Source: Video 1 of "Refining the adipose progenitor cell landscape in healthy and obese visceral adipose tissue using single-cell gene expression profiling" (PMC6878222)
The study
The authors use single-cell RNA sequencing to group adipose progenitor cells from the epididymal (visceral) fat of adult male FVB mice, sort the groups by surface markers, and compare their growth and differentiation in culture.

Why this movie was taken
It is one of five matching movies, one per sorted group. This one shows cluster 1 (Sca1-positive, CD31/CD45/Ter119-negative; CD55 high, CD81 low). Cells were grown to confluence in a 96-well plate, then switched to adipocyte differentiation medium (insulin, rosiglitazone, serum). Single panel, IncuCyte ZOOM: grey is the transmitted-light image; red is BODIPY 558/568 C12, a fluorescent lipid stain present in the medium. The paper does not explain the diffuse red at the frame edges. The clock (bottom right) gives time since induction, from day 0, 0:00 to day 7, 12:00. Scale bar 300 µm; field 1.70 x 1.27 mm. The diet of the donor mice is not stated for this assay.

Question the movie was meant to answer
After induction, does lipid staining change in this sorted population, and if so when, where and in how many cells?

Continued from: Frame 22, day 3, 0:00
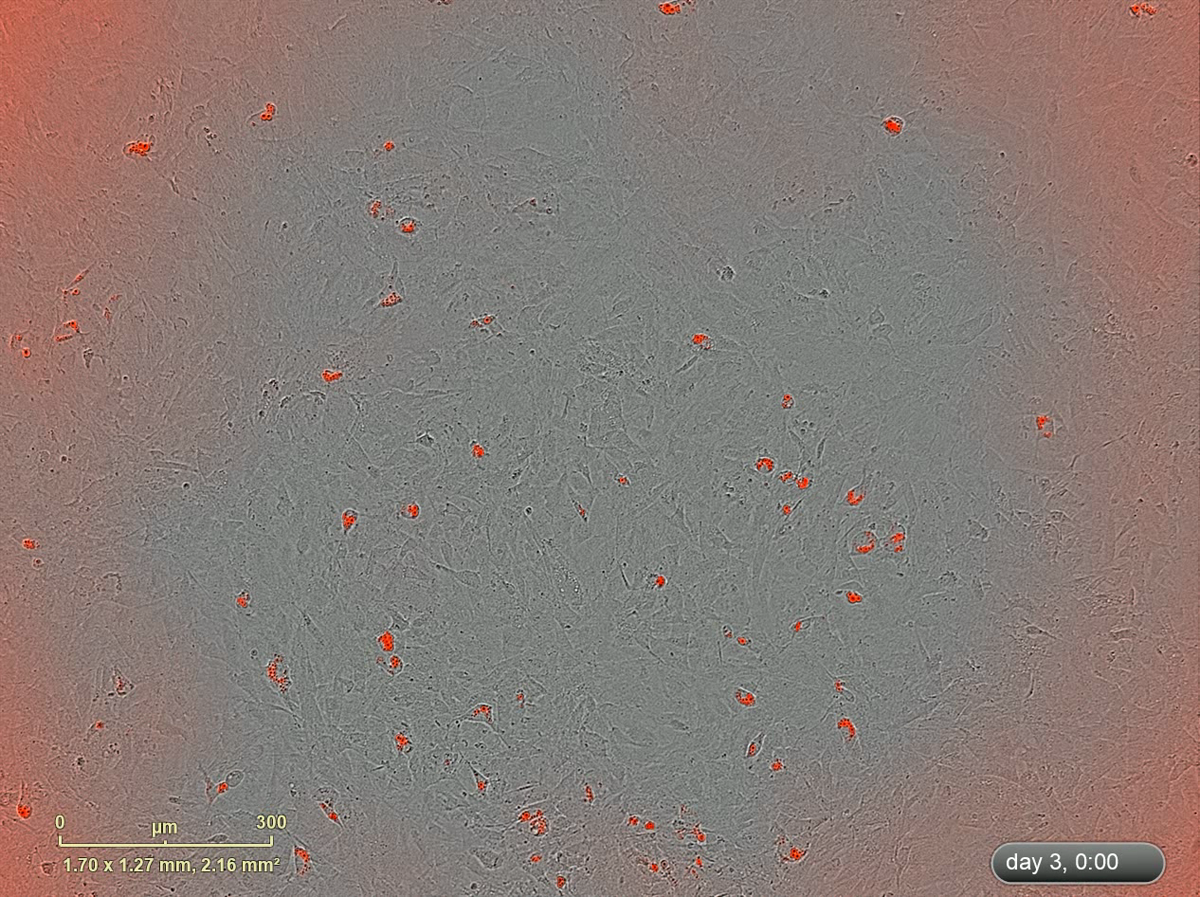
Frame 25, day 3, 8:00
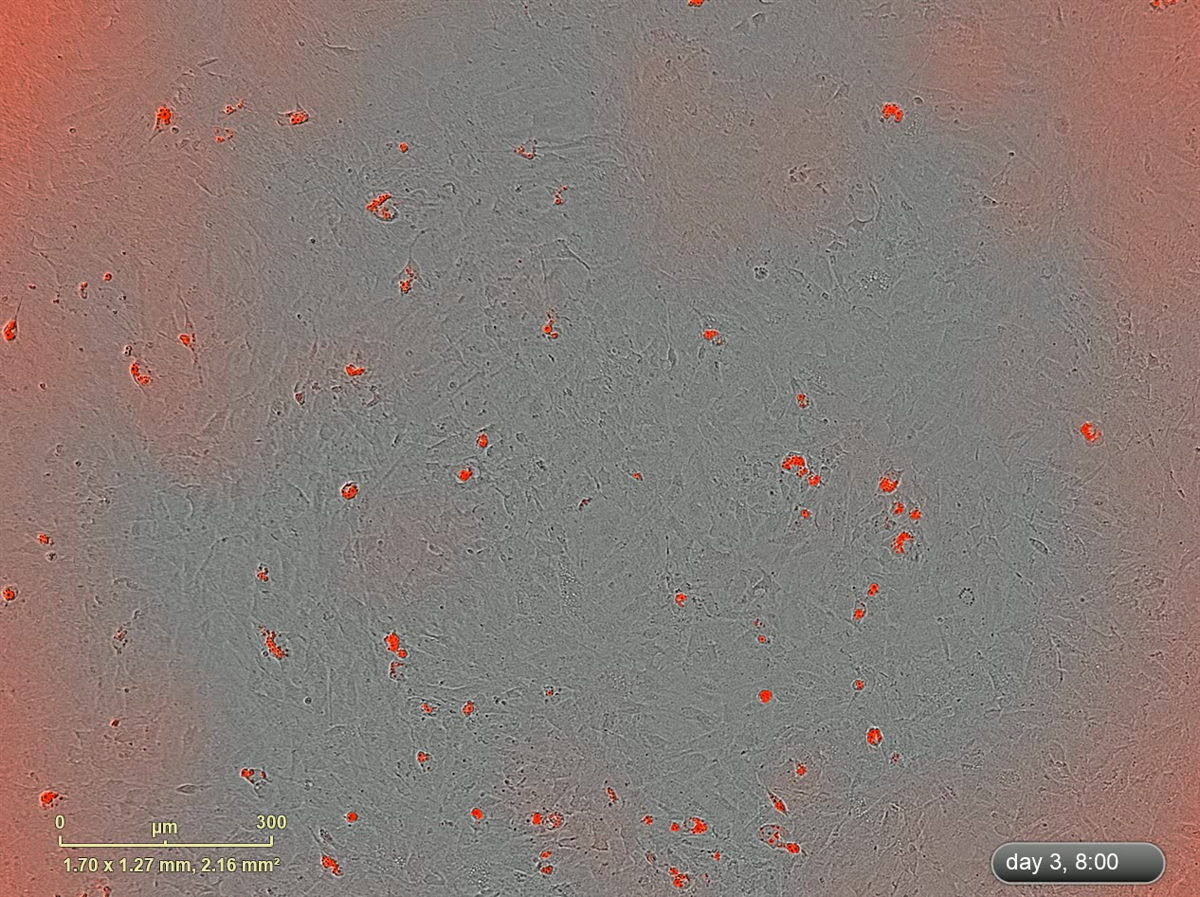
Lipid storage is consolidating in the responding progenitors, with little net recruitment: I count about 65–75 BODIPY-positive cells or cell-sized clusters, against 60–65 before, within counting error. Near the left edge, scattered puncta gather into a well-filled cell. In the upper left, previously dark granules acquire faint signal, again fitting small droplets taking up fatty acid or crossing detection.

Labelled cells still move while storing lipid. Right of centre, two close from roughly 90 to 40 µm apart. Just above them, a neighbouring pair meets by 2:34, then resolves into one cell with a crescent of droplets, probably around its nucleus, and two smaller labelled bodies. That could be division of a lipid-bearing cell, separation of overlapping cells, or fragmentation; no mitotic figure is visible.

Filling is not the only fate possible: one labelled cell toward the lower edge contracts into a dense sphere, perhaps dying or packing its droplets tightly. Most of the sheet remains flat and unlabelled.

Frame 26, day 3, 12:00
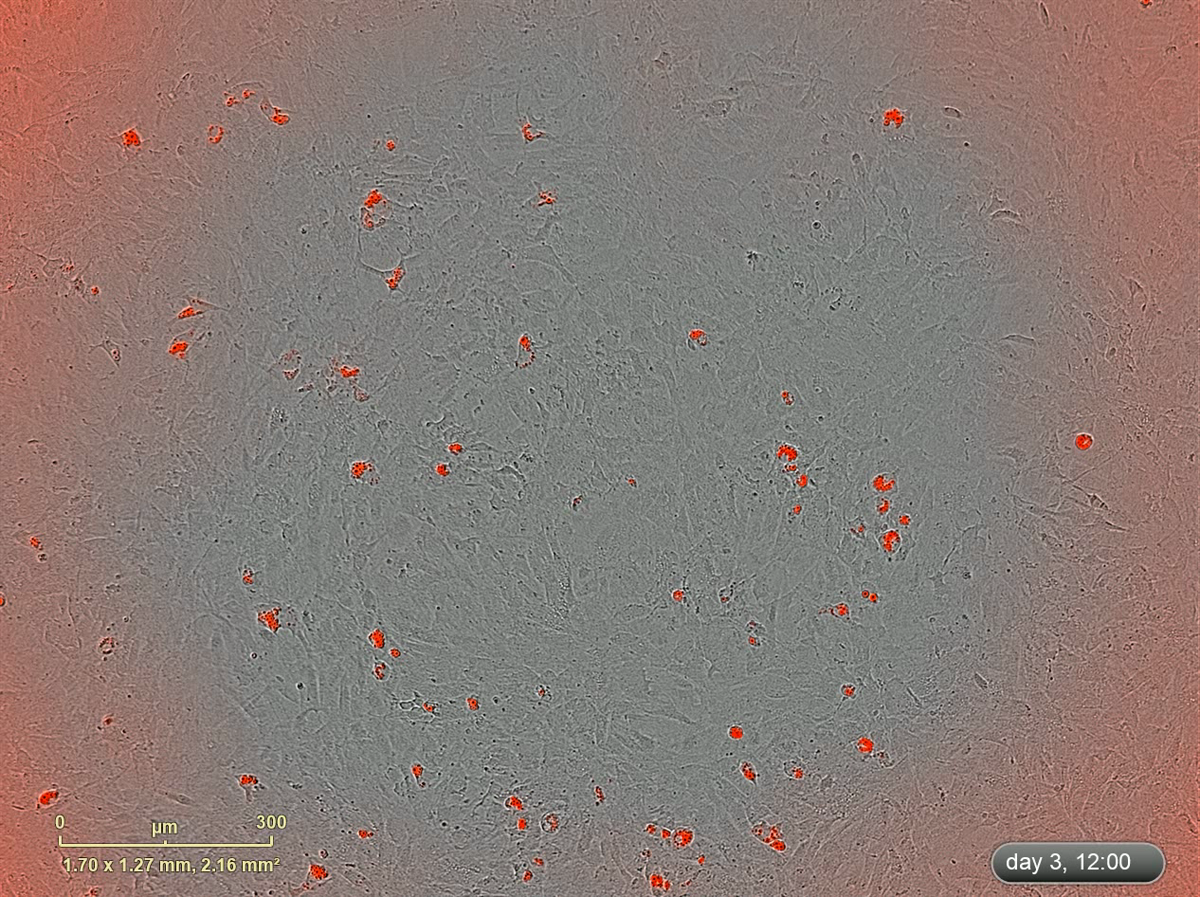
The responding progenitors are rearranging the lipid they already hold rather than recruiting many newcomers: roughly 60–70 cells or clusters carry BODIPY, unchanged within counting error. Right of centre, the best-filled cells keep their droplets in crescents or horseshoes around a clear zone, probably the nucleus, so storage is still multilocular. A granular neighbour beside them gains puncta, as does a dark granular cell left of centre, again fitting small droplets filling or crossing detection.

Storing lipid still does not fix cell shape or position. Near the right edge, an irregular labelled cell becomes a smooth sphere, which could mean division, loosening or early death. Toward the lower edge, a labelled spindle probably shortens into an oval and shifts about 60 µm, while right of centre another cell extends a lipid-bearing process.

Most of the sheet remains flat, confluent and unlabelled. With recruitment slow since day 2, most cells in this group look slow or resistant, though late responders remain possible.

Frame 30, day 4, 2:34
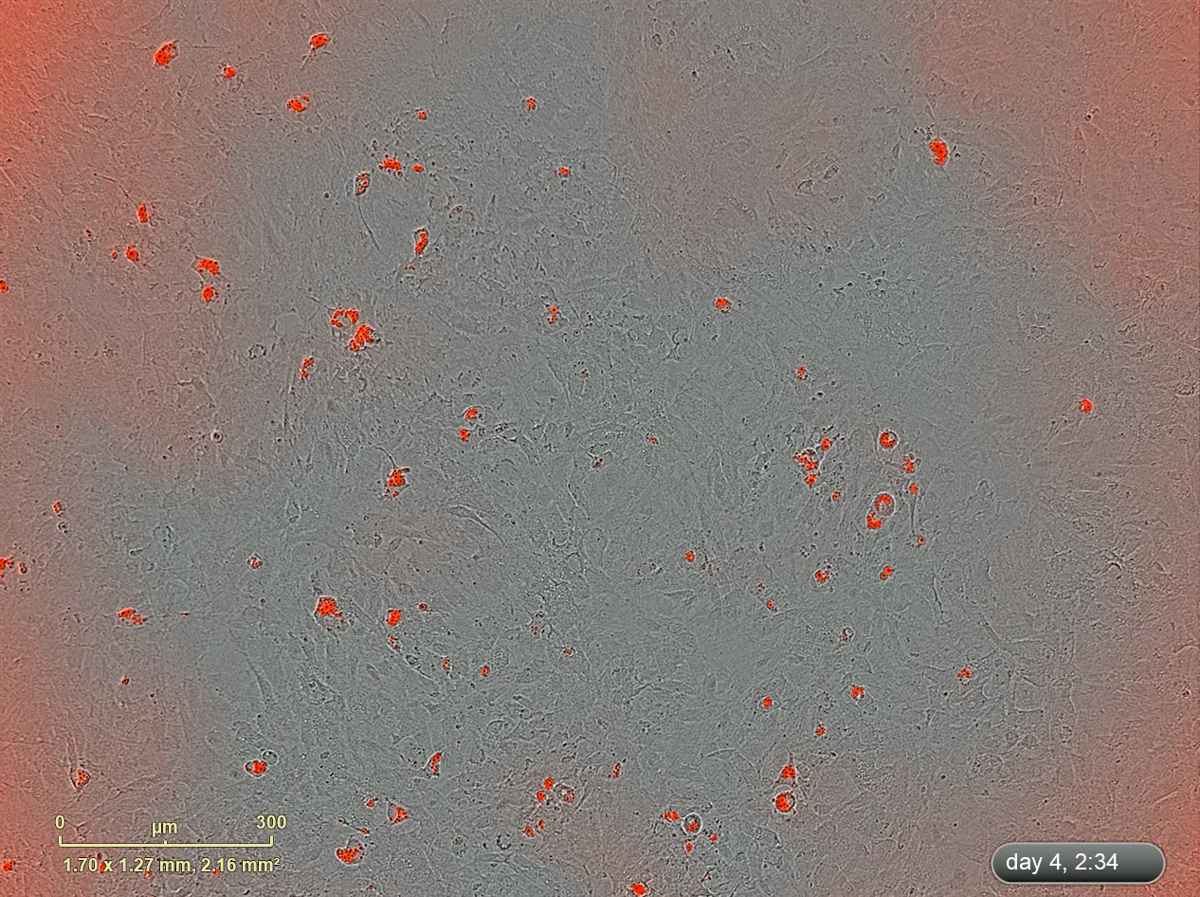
The responding progenitors keep loading lipid while recruitment stays slow: about 70–80 cells or clusters now carry BODIPY, a rise barely beyond counting error. Left of centre, a cell that held only a faint ring of puncta fills into a bright horseshoe of droplets over about twelve hours, mostly by 20:00, and ends up beside its well-filled neighbour. Fatty-acid esterification is probably outpacing lipolysis there, and droplets stay multilocular.

Right of centre and along the lower edge, several labelled cells now show smooth, refractile, weakly stained spheres, some with lipid pushed to one side. At up to 30 µm these seem too large for a nucleus, so my nuclear reading does not fit every clear zone; a vacuole, swollen cell or poorly labelled large droplet is possible.

Much of the field shifts together, but the upper-right cell moves against that drift, so lipid-bearing cells still migrate. Near the left edge, a labelled cell rounds, then settles against a neighbour, showing that rounding need not mean death. Most of the sheet remains flat and unlabelled.

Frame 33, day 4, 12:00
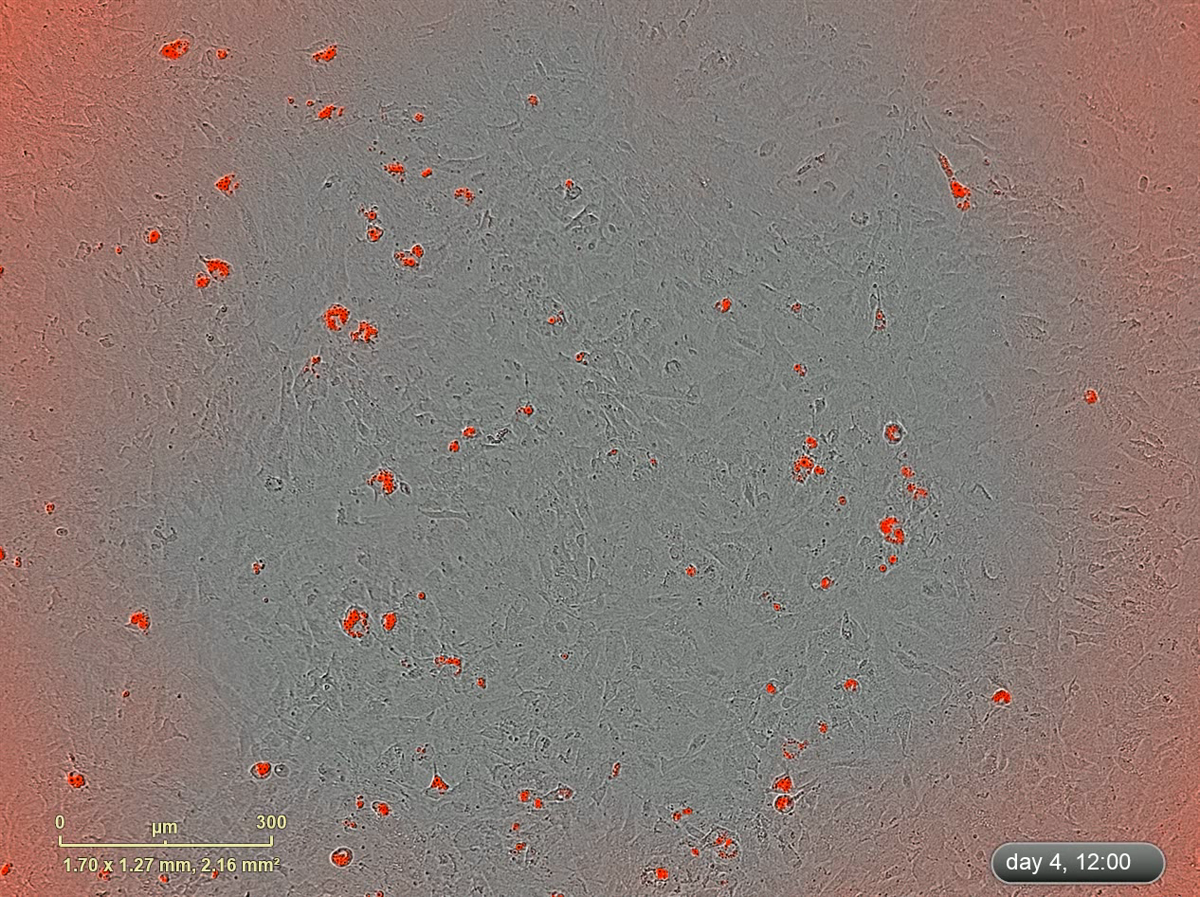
The responding progenitors keep remodelling and loading lipid, with only a few newcomers; roughly 70–80 cells or clusters carry BODIPY, unchanged within counting error. In the upper centre-left, scattered puncta gather into a distinctly labelled cell by 12:00, and toward the lower right a weakly stained cell fills noticeably, so some cells are still crossing the threshold or adding triglyceride.

Lipid storage has not locked these cells into adipocyte form. The upper-right cell stretches from a compact body into a spindle about 100 µm long by 8:00, with droplets spread along it. Near the upper left, another extends long processes, then compacts after shifting roughly 100 µm relative to labelled neighbours. Such elongation and traction suggest an active cytoskeleton, typical of immature adipocytes, though rare lipid-laden phagocytes remain possible.

Right of centre, one large clear sphere disappears as the labelled cell there becomes compact, favouring a transient vacuole or swelling over a stable, poorly stained droplet. Most neighbours remain flat and unlabelled.

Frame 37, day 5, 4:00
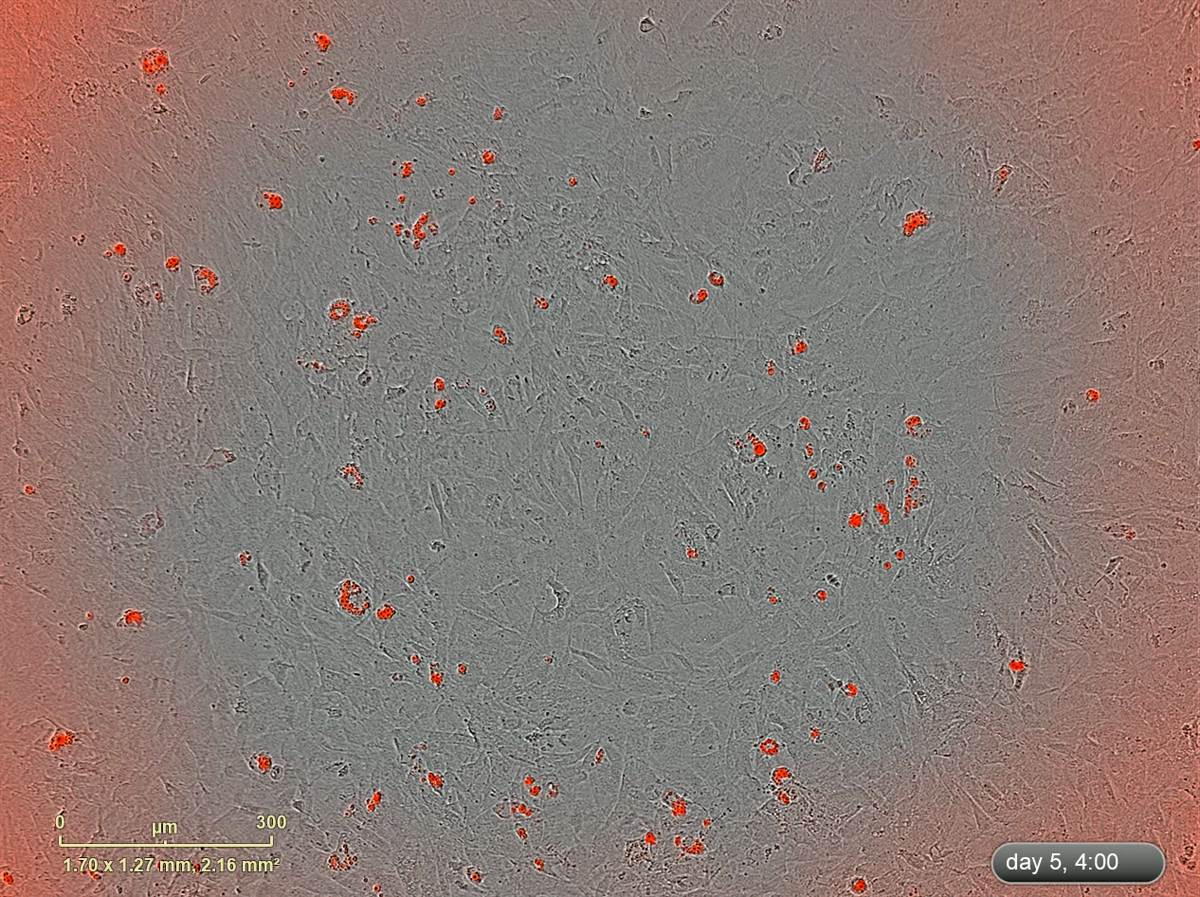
The responding progenitors are turning over lipid as well as storing it. Left of centre, a well-filled cell steadily loses BODIPY signal, ending as a few puncta among dark granules by day 5, 4:00. Its labelled neighbours stay bright, so a focus change alone is unlikely. Lipolysis may be outpacing re-esterification despite insulin, or the cell may be dying or shedding droplets. Meanwhile, the large cell below it keeps a broad horseshoe of separate droplets, so storage there remains multilocular.

Losses are offset by small gains: near the left edge, a granular patch that had no distinct signal acquires faint puncta from day 5, 0:00, leaving the count at roughly 70–80 cells or clusters.

The upper-right spindle had recompacted by 16:00, so its elongation was reversible. Right of centre, two closely joined labelled bodies separate by day 5, 0:00, probably neighbours moving apart, though division cannot be excluded. Most of the sheet remains flat and unlabelled, strengthening the case for a poorly responsive majority.

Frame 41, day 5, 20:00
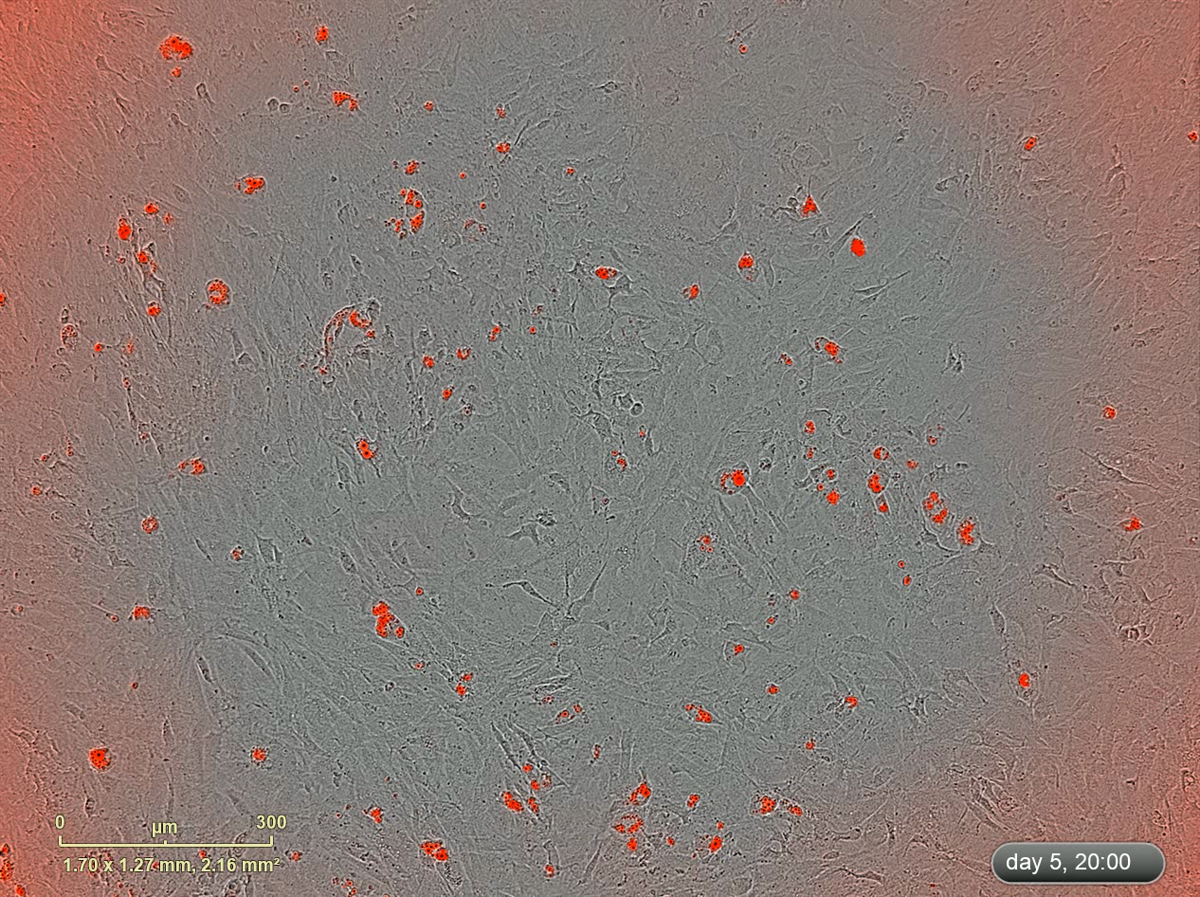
The responding progenitors are gaining lipid and newcomers again: roughly 85–95 cells or clusters carry BODIPY, up from 70–80, and the stained area grows by nearly 30% with image sharpness almost unchanged. Right of centre, loose strings of puncta resolve into two well-filled, multilocular cells by 16:00, as the group spreads toward the lower right. Two sparsely labelled cells in the upper right also fill and compact.

Left of centre, the cell that had lost signal regains it, its fine puncta giving way to two droplets about 10 µm across by 16:00. Droplet fusion or lipid transfer between droplets, with renewed esterification, would fit, so that loss was reversible. Above it, a bright pair gives way to a looser, elongated arc of puncta, suggesting spreading or partial lipid loss. The large horseshoe below closes into a lobed cluster.

The motile upper-right cell contracts into a dense body within four hours, then travels about 80–90 µm by 16:00, so compaction was not immediate death.

Many unlabelled neighbours now look spindle-shaped or stellate. A few rounded, joined, unlabelled pairs also appear and are gone four hours later, probably dividing cells, so some of the majority may still be cycling.

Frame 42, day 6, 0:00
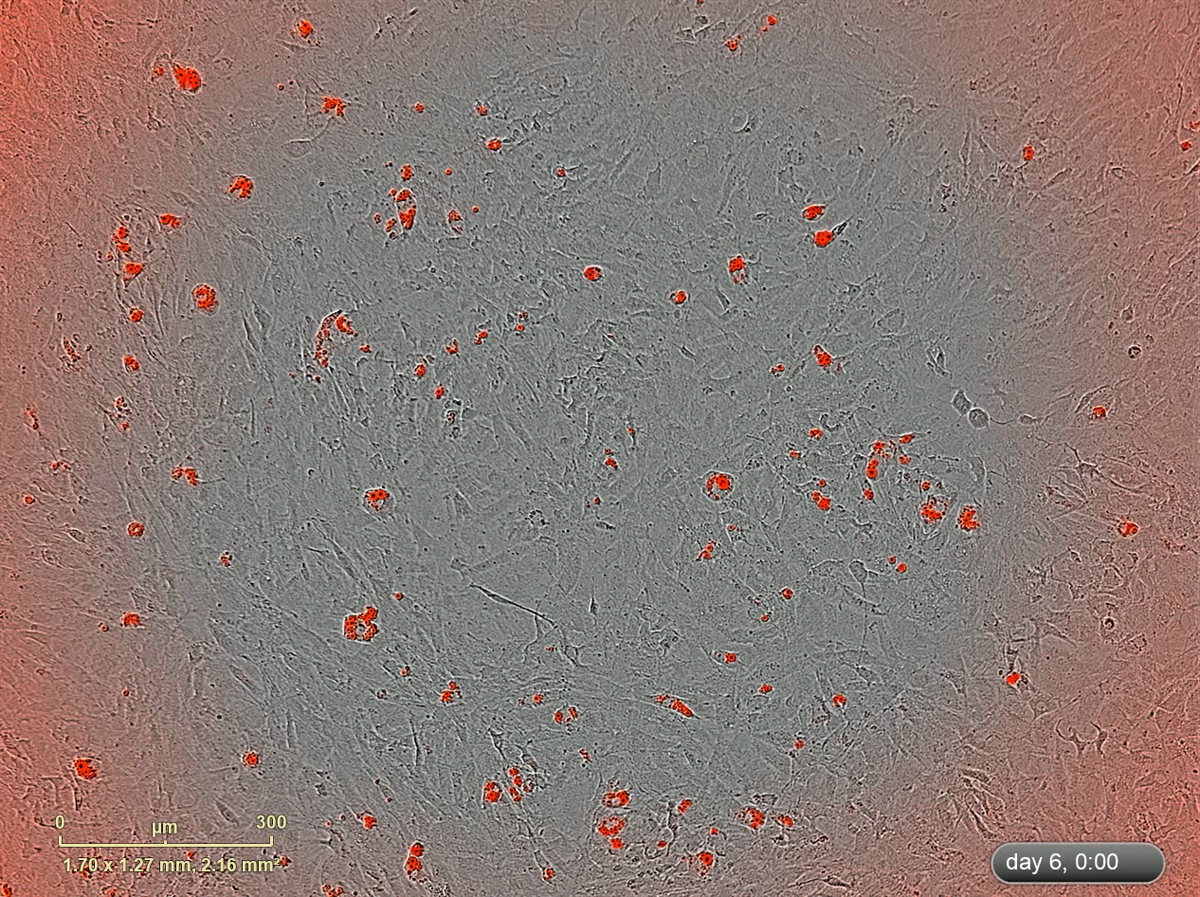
The responding progenitors are mainly redistributing stored lipid, with no clear recruitment over these four hours: roughly 85–95 cells or clusters still carry BODIPY. In the lower left-centre, the large cell's lobed cluster reopens into a broad ring of separate droplets around a clear zone, so its closure was reversible. Above it, a compact labelled cell rounds up as its droplets form a crescent, and it shifts about 60–70 µm relative to its neighbours. Cytoskeletal and nuclear repositioning could explain this without much new triglyceride synthesis.

The arc left of centre keeps a distinct string of labelled droplets, favouring spreading over the lipid loss I suggested. The motile upper-right cell closes from about 90 to 40 µm from a labelled neighbour, so lipid storage still coexists with movement.

Toward the right, two adjacent, rounded, unlabelled cells now stand out, perhaps sister cells after division or detaching cells; no division is visible. Most neighbours remain unlabelled, with no sudden wave of conversion.

